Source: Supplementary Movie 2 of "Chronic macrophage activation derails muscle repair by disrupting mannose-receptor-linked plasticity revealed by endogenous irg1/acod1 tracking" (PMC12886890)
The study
The authors cut off part of the tail of 2-day-old zebrafish embryos, which injures skeletal muscle, and follow immune cells in the living animal. They use a GFP knock-in at irg1/acod1, a gene linked to macrophage activation, in normal fish and in mutants with chronic inflammation.

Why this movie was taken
It follows a wild-type fish (WT, +/+) from 48 hours post-amputation (hpa), later than the study's 24 hpa movies. Blue: macrophages (mpeg1:BFP). Green: irg1-KI:GFP, reporting irg1 expression; blue plus green looks cyan. Red: neutrophils (lyz:mCherry). Single panel, 3D view of a confocal stack (40 planes, 3 µm steps, 40x objective), one stack every 4 min; the clock runs from 0:00:00 to 14:51:59. Scale bar 50 µm. Labels in the first frame mark fin (left), muscle, and CHT (caudal hematopoietic tissue, lower right); the dotted line and arrows were drawn by the authors.

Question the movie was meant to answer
How do macrophages and neutrophils move and distribute at this stage after injury, and does the macrophages' irg1 reporter signal change over time?

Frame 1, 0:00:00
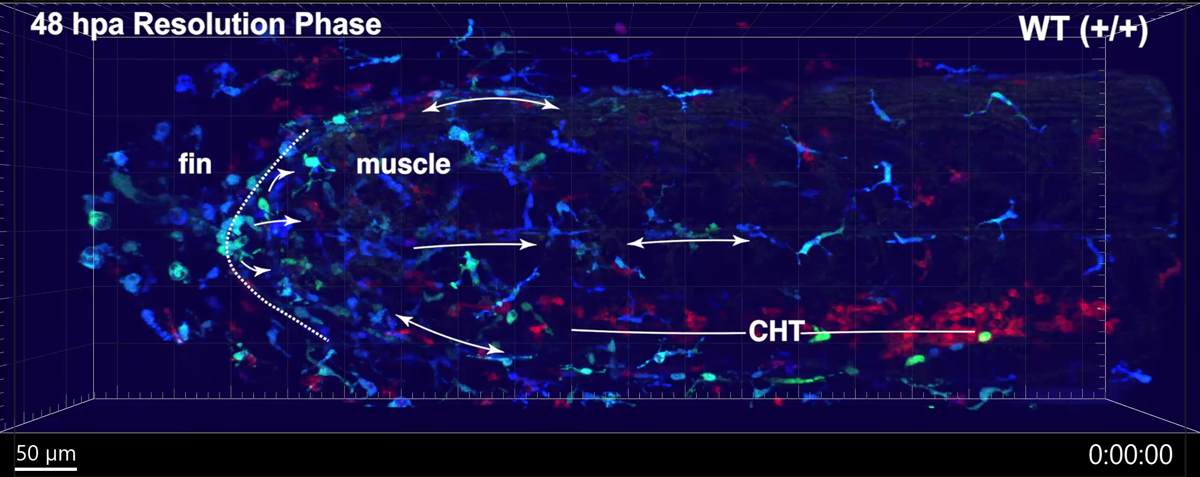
Two days after amputation, the tail stump is still full of macrophages, and many of them carry the irg1 reporter. Macrophages (mpeg1:BFP) clear debris from torn muscle fibres and signal to repairing tissue, while neutrophils (lyz:mCherry) are typically the earlier, shorter-lived responders, supplied in part by the CHT, a blood-forming niche. Irg1 makes itaconate in mitochondria, a metabolite that restrains inflammation in other systems, and its gene is typically induced by inflammatory signals. GFP can outlast transcription, so the signal records recent as well as current activation.

Macrophages are densest in the fin and injured muscle. The strongest irg1 signal in them is in a cluster at the fin–muscle boundary and in a few cells just inside the muscle, one with branched processes. Neighbouring macrophages have little GFP, so activation differs from cell to cell. Many fin macrophages are rounded, perhaps loaded with debris, whereas those in distant trunk are sparse, elongated or branched, some lying along the midline, probably the muscle septum. Neutrophils are concentrated in the CHT, with only scattered cells near the wound, which fits a waning neutrophil response. A few compact GFP-bright cells near the CHT show little BFP, so their identity is uncertain.

The drawn arrows propose routes into and along the muscle; one frame cannot show movement. The movie will test whether macrophages disperse, and whether irg1 fades as they do.

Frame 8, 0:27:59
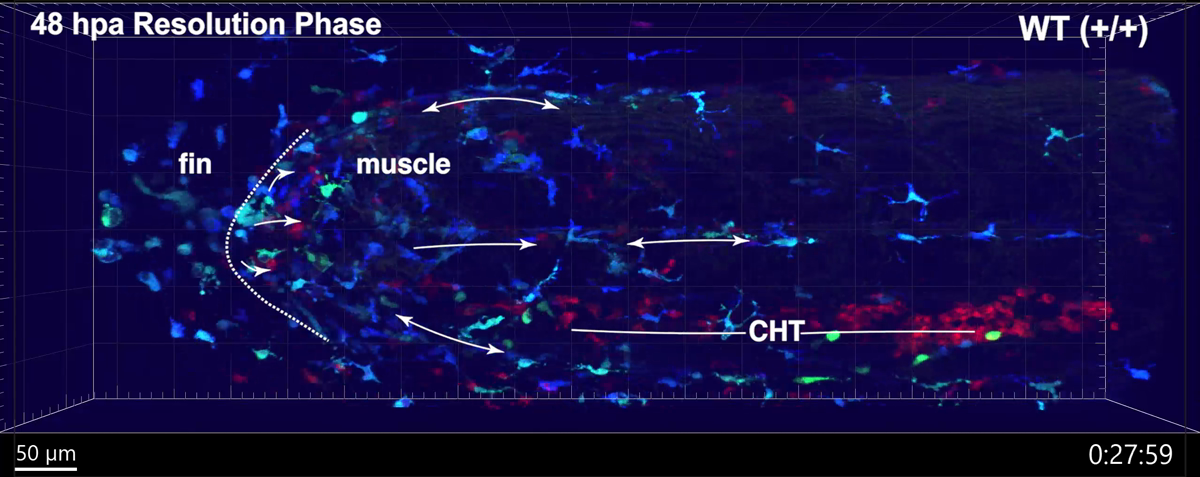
The wound-edge macrophages are active, but most are remodelling and probing locally rather than leaving. The irg1-bright cluster at the fin–muscle boundary loosens into a dorsal clump and a few more ventral cells. Just inside the muscle, a strongly irg1-positive macrophage repeatedly extends and retracts processes, alternating between stretched and star-shaped forms within minutes with little net travel. Such actin-driven reshaping probably lets it sample debris and damaged fibres. Several fin macrophages stay nearly in place, with dark, vacuole-like spaces that support the debris-loading idea.

Neutrophils become more conspicuous beside this cluster from about 16 minutes, so some are still being drawn to, or patrolling, the wound edge. Their source is unclear; the CHT pool remains dense, and no stream from it is visible.

Farther along the trunk, macrophages change between branched and elongated shapes, with some remaining aligned along the midline. Irg1 reporter signal shows no overall decline; half an hour is short relative to GFP's usual persistence.

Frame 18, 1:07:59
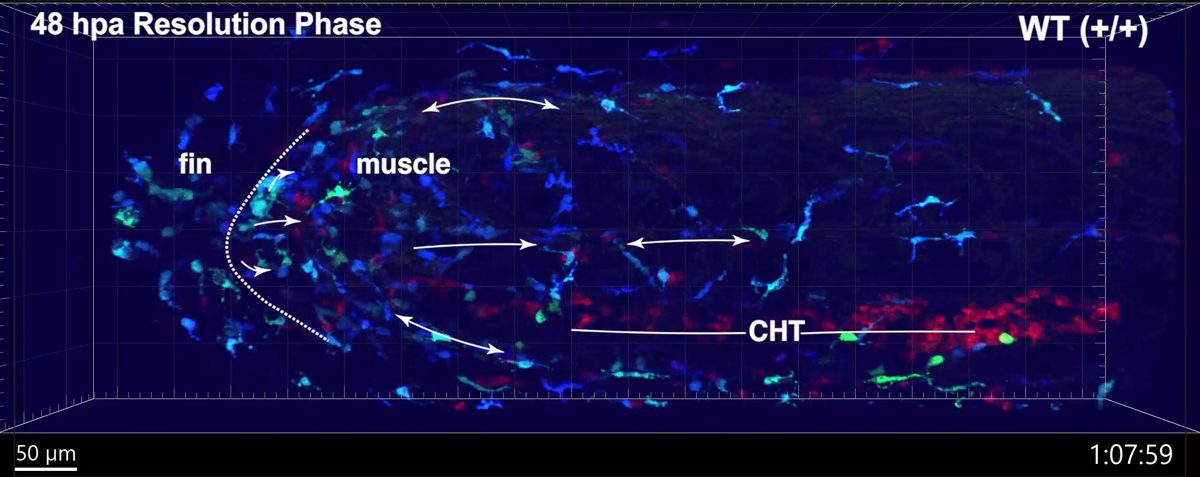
Macrophage behaviour is now splitting by location: wound-edge cells stay put, while several trunk cells patrol. At the fin–muscle boundary, the irg1-positive clump stretches dorsally along the border, and the bright macrophage just inside the muscle cycles between compact and branched shapes without net travel once a small shift shared by the whole tail is discounted. Debris, adhesion or local chemoattractants probably hold them there.

In the trunk, a branched macrophage beside the CHT climbs roughly 30 µm toward the midline, while one lying along the midline turns and extends dorsally. The midline is therefore a path that cells can leave, not a fixed track. Ventrally, an elongated irg1-bright cell glides about 50 µm away from the stump, mostly within 20 minutes. Its motility suggests a myeloid cell, though its BFP is faint; compact GFP-bright cells in the CHT barely move.

Neutrophils keep shifting among the wound macrophages, with fewer touching the boundary clump by the end. The irg1 reporter persists, so activation is compatible with both staying and roaming.

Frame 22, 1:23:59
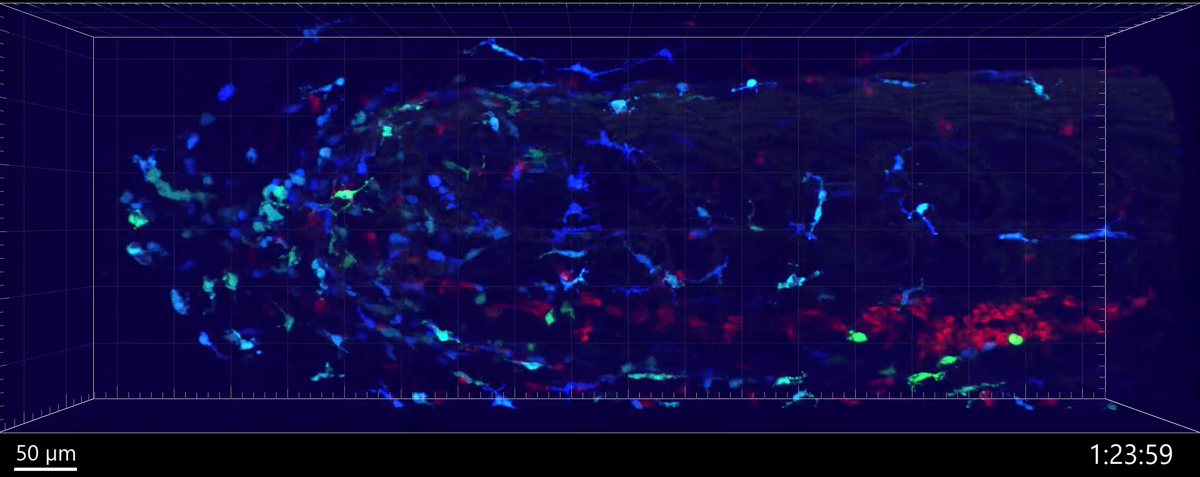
The wound-edge macrophages remain anchored, apparently handling material on site, while trunk macrophages keep patrolling. The irg1-positive boundary clump holds its place as rounded, partly vacuolated cells, which fits debris digestion. The bright macrophage just inside the muscle goes from star-shaped to compact to spindle-like, then sends a long, thin process toward the trunk; its body does not follow, so this is still probing.

Neutrophils change position between scans. One briefly overlaps a macrophage dorsal to that bright cell and is separate four minutes later, perhaps a short contact, perhaps only overlap in depth. Scattered neutrophils also lie between the CHT and the stump, a possible supply route, but their direction cannot be read.

In the trunk, one elongated macrophage swings upright above the midline, and a branched one nearby narrows and reorients. The ventral irg1-bright cell shortens and slows, so its earlier glide was a burst. Irg1 reporter signal shows no sustained change.

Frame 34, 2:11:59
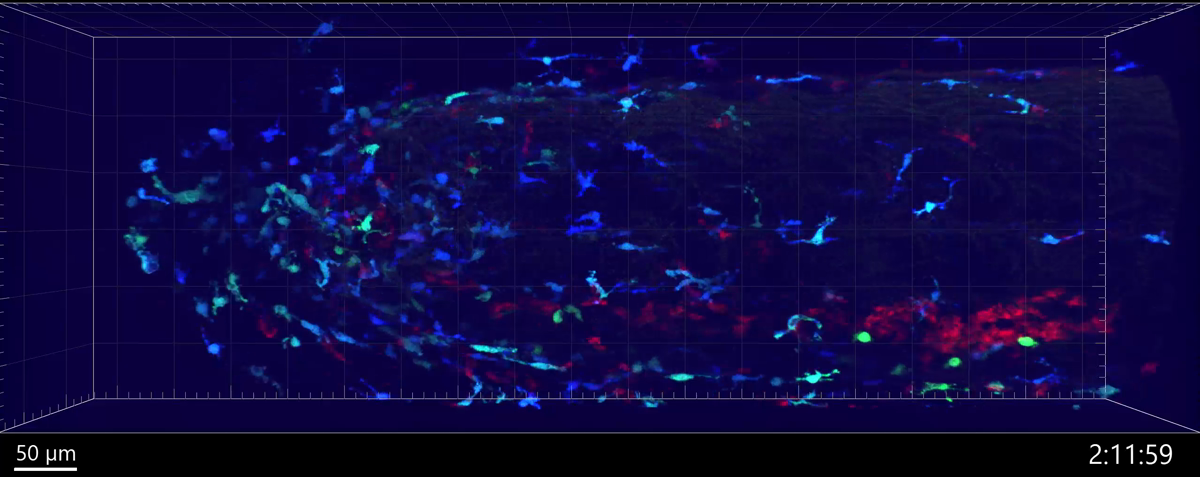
The wound-edge macrophages are less fixed than they seemed. The irg1-bright one just inside the muscle finally moves its body, crawling roughly 25 µm ventrally along the muscle edge, mostly between 1:40 and 1:56, then going back to probing in place. This corrects my reading of it as anchored: it appears to dwell, then relocate. Neutrophils lie against it as it settles; whether they touch or only overlap in depth is unclear, but they continue to visit the wound.

The boundary clump opens into an arc of large, vacuolated cells without dispersing. In the fin, the thick part of a long irg1-positive macrophage shifts along its length toward the stump, probably as the cell body or ingested cargo moves inside it.

In the trunk, an irg1-positive macrophage descends about 35 µm toward the CHT and curls up, while the upright one settles back onto the midline, sends up a thin process and retracts it. One distal fin cell loses GFP brightness, but irg1 signal persists overall.

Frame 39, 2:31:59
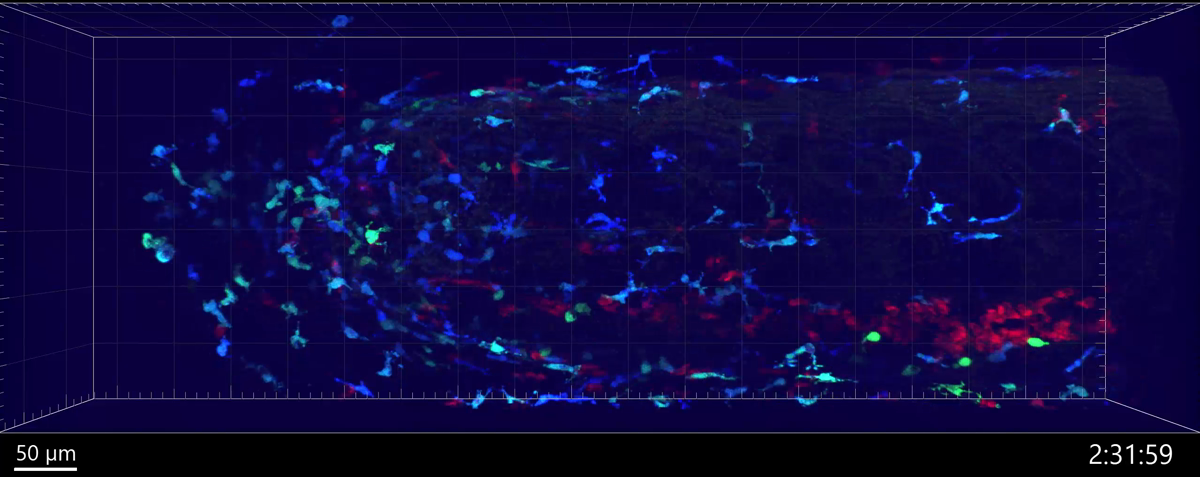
The trunk now supplies macrophages toward the injury: two cells run along the midline stumpward, in the direction of the wound. The farther one covers roughly 130 µm in 20 minutes, about 6–7 µm/min and fairly steadily. The leading one moves less, then extends a long process curving dorsally. The septum probably offers a low-resistance path; wound attraction is plausible, but two cells cannot establish it, especially as an irg1-positive dorsal macrophage drifts the other way and overlaps a neutrophil.

At the wound, the bright macrophage just inside the muscle resumes probing, from star-shaped to stretched to rounded, with little travel. In the fin, the long irg1-positive "cell" resolves into a slim bright part and a dim, rounded body, so my reading of cargo moving within one macrophage may have been two overlapping cells. A low-irg1 macrophage slides alongside it. A distal fin cell brightens as it becomes compact, possibly concentrating existing GFP; irg1 signal otherwise persists.

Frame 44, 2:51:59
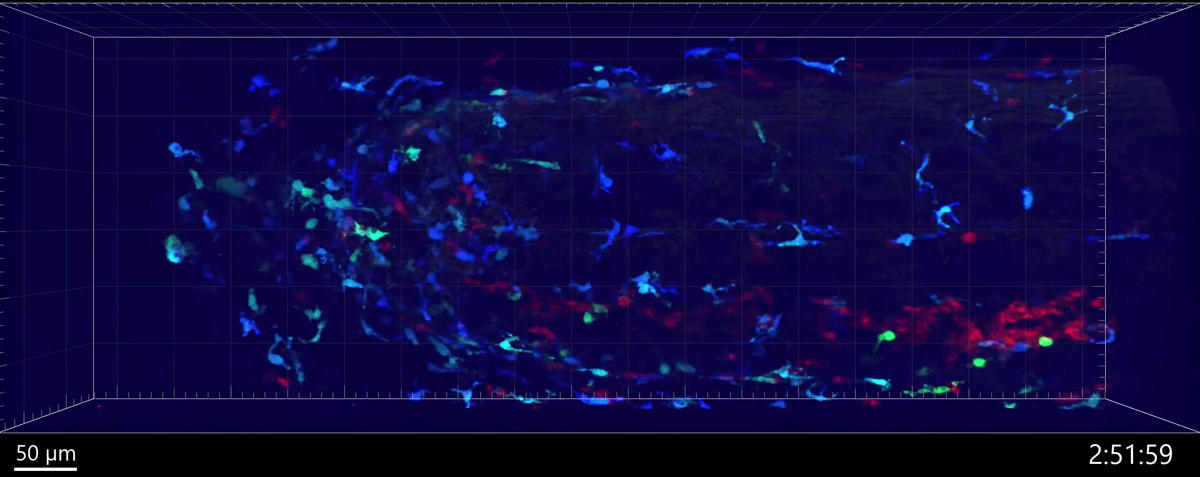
The midline keeps carrying macrophages stumpward, but their traffic ends in encounters as well as travel. An elongated macrophage that appears to be one of the earlier travellers passes the branched cell and reaches another macrophage farther along the septum by about 2:44, then stops advancing. Another enters along the midline from the trunk side. The "long process" I described there now looks like a separate macrophage, because it becomes a compact cell clear of its neighbour within four minutes. A neutrophil overlaps this cell from about 2:40, lies beside it at 2:48, then moves to the midline, so any contact was short, without visible engulfment.

At the wound, the bright irg1-positive macrophage flattens and reaches toward the fin, while an irg1-positive clump cell extends a process toward the muscle. Neutrophils still come and go around them, but lyz:mCherry-positive area in the stump is now less than half of what it was around 2:00, so the neutrophil response there is waning while macrophages stay dense. Ventrally, one irg1-bright cell glides roughly 30 µm away from the stump. Irg1 signal persists, with no tissue-wide decline.

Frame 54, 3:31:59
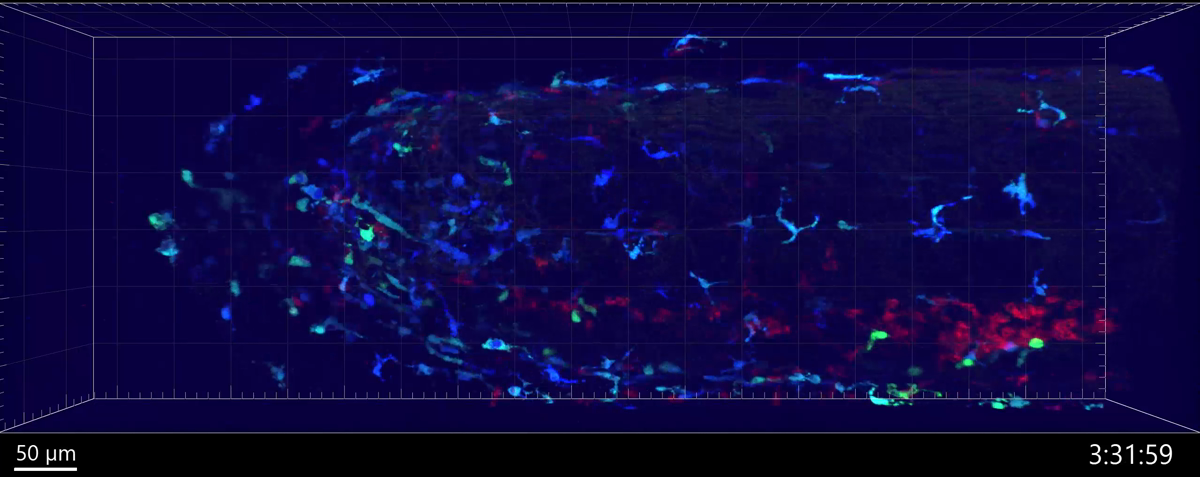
The irg1-positive macrophages keep cycling between roaming and material handling. At the ventral muscle edge, one withdraws its branches and rounds up by about 3:04, then forms a GFP-rich rim around a BFP-bright core before stretching again. The core may be a phagosome whose acidity dims GFP more than BFP, possibly holding macrophage debris; a low-irg1 cell overlapping in depth is the alternative.

In the fin, one distal macrophage becomes two between 3:12 and 3:20. Touching cells separating seems likelier than division, since GFP was uneven beforehand.

Just inside the muscle, the bright macrophage becomes compact again, while neighbouring irg1-positive cells lie stretched along the wound border. Below the midline, another climbs about 30 µm toward it, mostly before 3:12, then becomes heavily branched. The midline macrophages branch without a new stumpward run, so that traffic is intermittent. Neutrophils continue to come and go near the wound, and irg1 signal persists overall.

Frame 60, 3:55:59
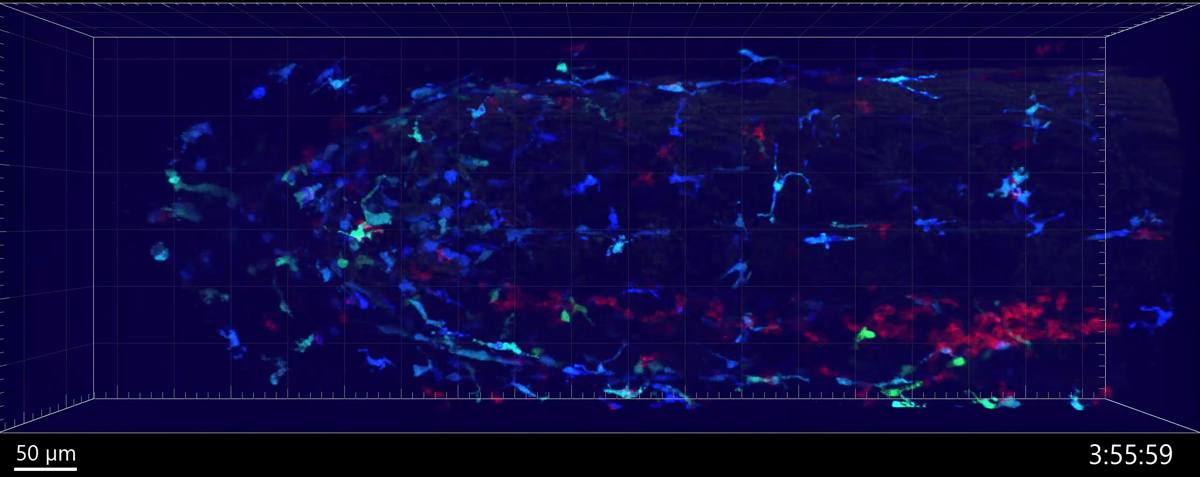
The midline path is busy again, and contact may turn cells back. An elongated macrophage runs stumpward at roughly 10 µm/min from 3:39 to 3:47, pauses about four minutes against a branched macrophage on the midline, then appears to return about 50 µm trunkward. In fly blood cells, such collisions can trigger contact repulsion; here, a spontaneous turn or a change of cell identity between scans is also possible.

Another branched macrophage leaves the midline, contracting into a compact body that climbs about 30 µm, then sends long, thin processes dorsally and back toward the midline. It apparently switches from moving to sampling. Neutrophils approach it late and overlap a slender irg1-positive midline cell at 3:47–3:51.

At the wound, the bright irg1-positive macrophage spreads from compact to branched. One compact GFP-bright CHT cell disappears between the last two scans, perhaps entering circulation or leaving the imaged depth. Tissue-wide irg1 signal persists.

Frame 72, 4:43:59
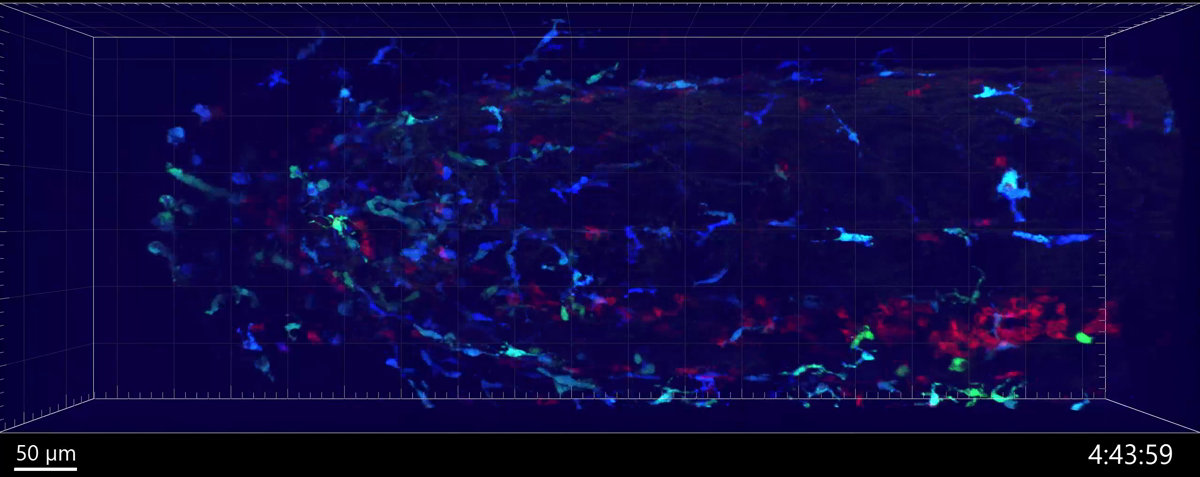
Trunk macrophages keep switching between searching and travelling. The long-branched cell above the midline retracts its processes while descending about 40 µm to the septum by 4:11. It becomes star-shaped beside a neutrophil, then stretches diagonally by 4:27; afterward its identity is uncertain. Another macrophage leaves the midline ventrally and stumpward, covering roughly 40 µm before branching near the CHT, so the septum serves as a crossing point as well as a track.

Farther trunkward, a branched, irg1-positive macrophage holds its place around small lyz:mCherry spots until about 4:27, then compacts. This could be uptake of neutrophil material or overlap in depth; a neutrophil remains beside it.

In the CHT, a compact GFP-bright cell appears at the trunkward end by 4:11 and stays, probably lodged from circulation. The same route could explain the earlier disappearance.

At the wound, the bright irg1-positive macrophage separates from a large irg1-positive neighbour after 4:27 and shifts about 20 µm finward. Irg1 signal is now shifting in place rather than vanishing: GFP-positive area is about a quarter below its opening level in the stump but about half above it in the trunk.

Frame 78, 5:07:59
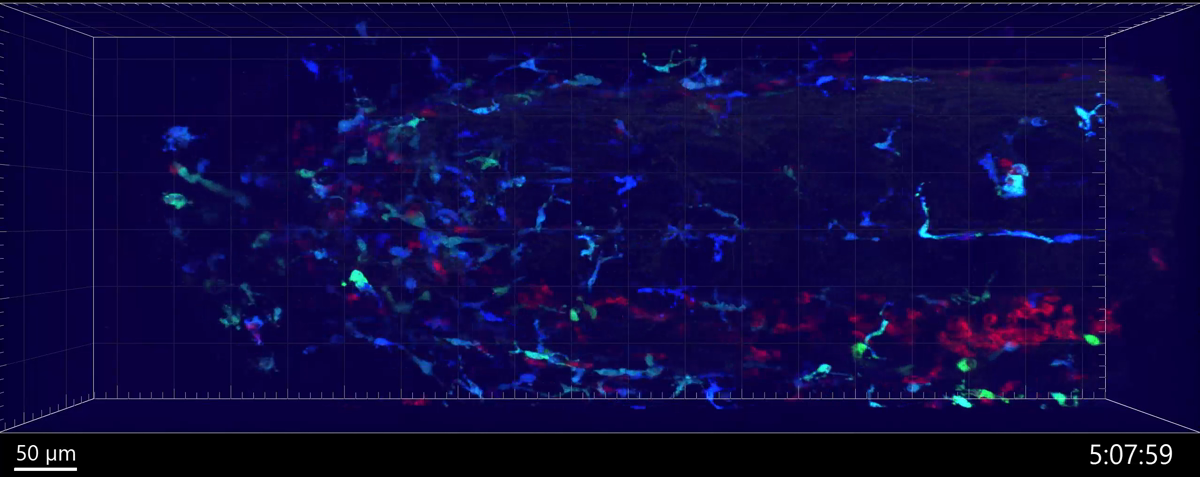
Macrophages and neutrophils now interact closely enough to suggest engulfment. In the trunk above the midline, the irg1-positive macrophage develops a ring around lyz:mCherry signal by 4:55–4:59, strengthening the earlier idea that it takes up neutrophil material. The ring then opens and the mCherry signal lies at its edge, so incomplete capture, a transient embrace or overlap in depth remains possible. A low-irg1 macrophage stays alongside.

On the septum, two macrophages converge by 4:51–4:55. The trunkward one then retreats roughly 55 µm between 4:59 and 5:03 before partly returning; its partner stops and extends a process about 40 µm dorsally. This second meet-and-retreat sequence favours contact-guided turning, without proving it. A dorsal macrophage crawls 60–75 µm farther trunkward.

At the wound, the bright irg1-positive macrophage stretches, travels roughly 45 µm ventrally by 5:03, then compacts, repeating its dwell-and-relocate behaviour. Around it the stump is thinning: macrophage (BFP) area and irg1 area are each about a third below their opening levels, while both have grown in the trunk. That fits net movement away from the wound, though cells also enter the trunk from outside the field.

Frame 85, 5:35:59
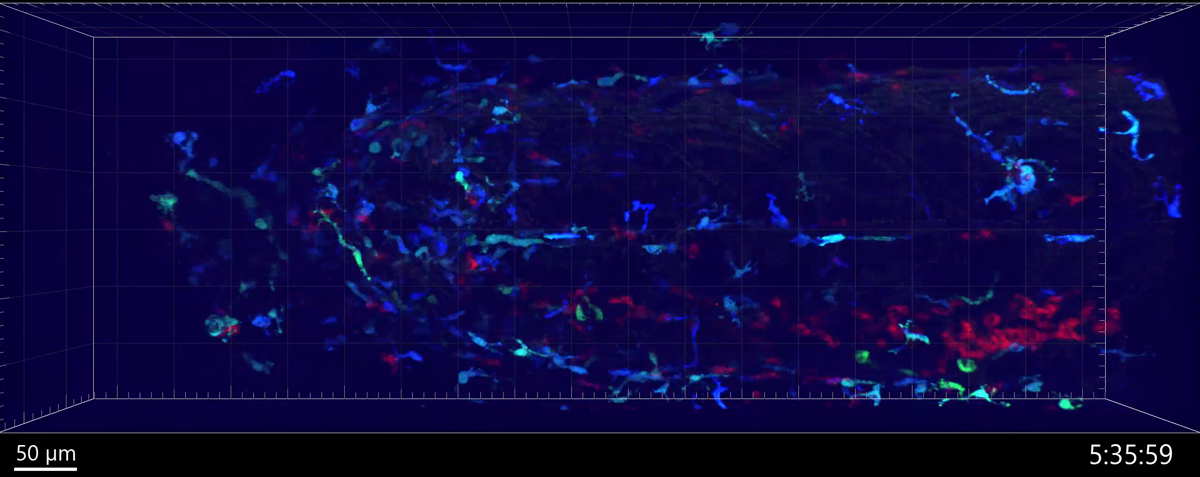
The engulfment-like encounter in the trunk looks only partly successful. The irg1-positive macrophage holds lyz:mCherry signal within its outline from 5:11 to 5:19. By 5:27 a neutrophil lies on its far side, then moves off toward the midline while weak mCherry remains within the macrophage. A nibble, a second neutrophil or depth overlap could explain this. The macrophage then branches, and a dorsal macrophage stretches in to reach it, perhaps drawn by the same material.

On the septum, two irg1-positive macrophages meet again by 5:15, then part: one retreats about 55 µm trunkward in four minutes, while the other absorbs its dorsal process and runs stumpward. This third separation strengthens contact-guided turning. The retreating cell appears to overlap a neutrophil, then return.

At the wound, the bright macrophage becomes a roughly 60 µm strand along the muscle edge, and a ventral fin macrophage rounds up, vacuolated. The compact GFP-bright CHT cell that arrived by 4:11 is gone by 5:27, consistent with temporary lodging. Bright irg1 cells remain at the wound, but GFP-positive area there is down to little more than half its opening value, matched by a similar loss of macrophages.

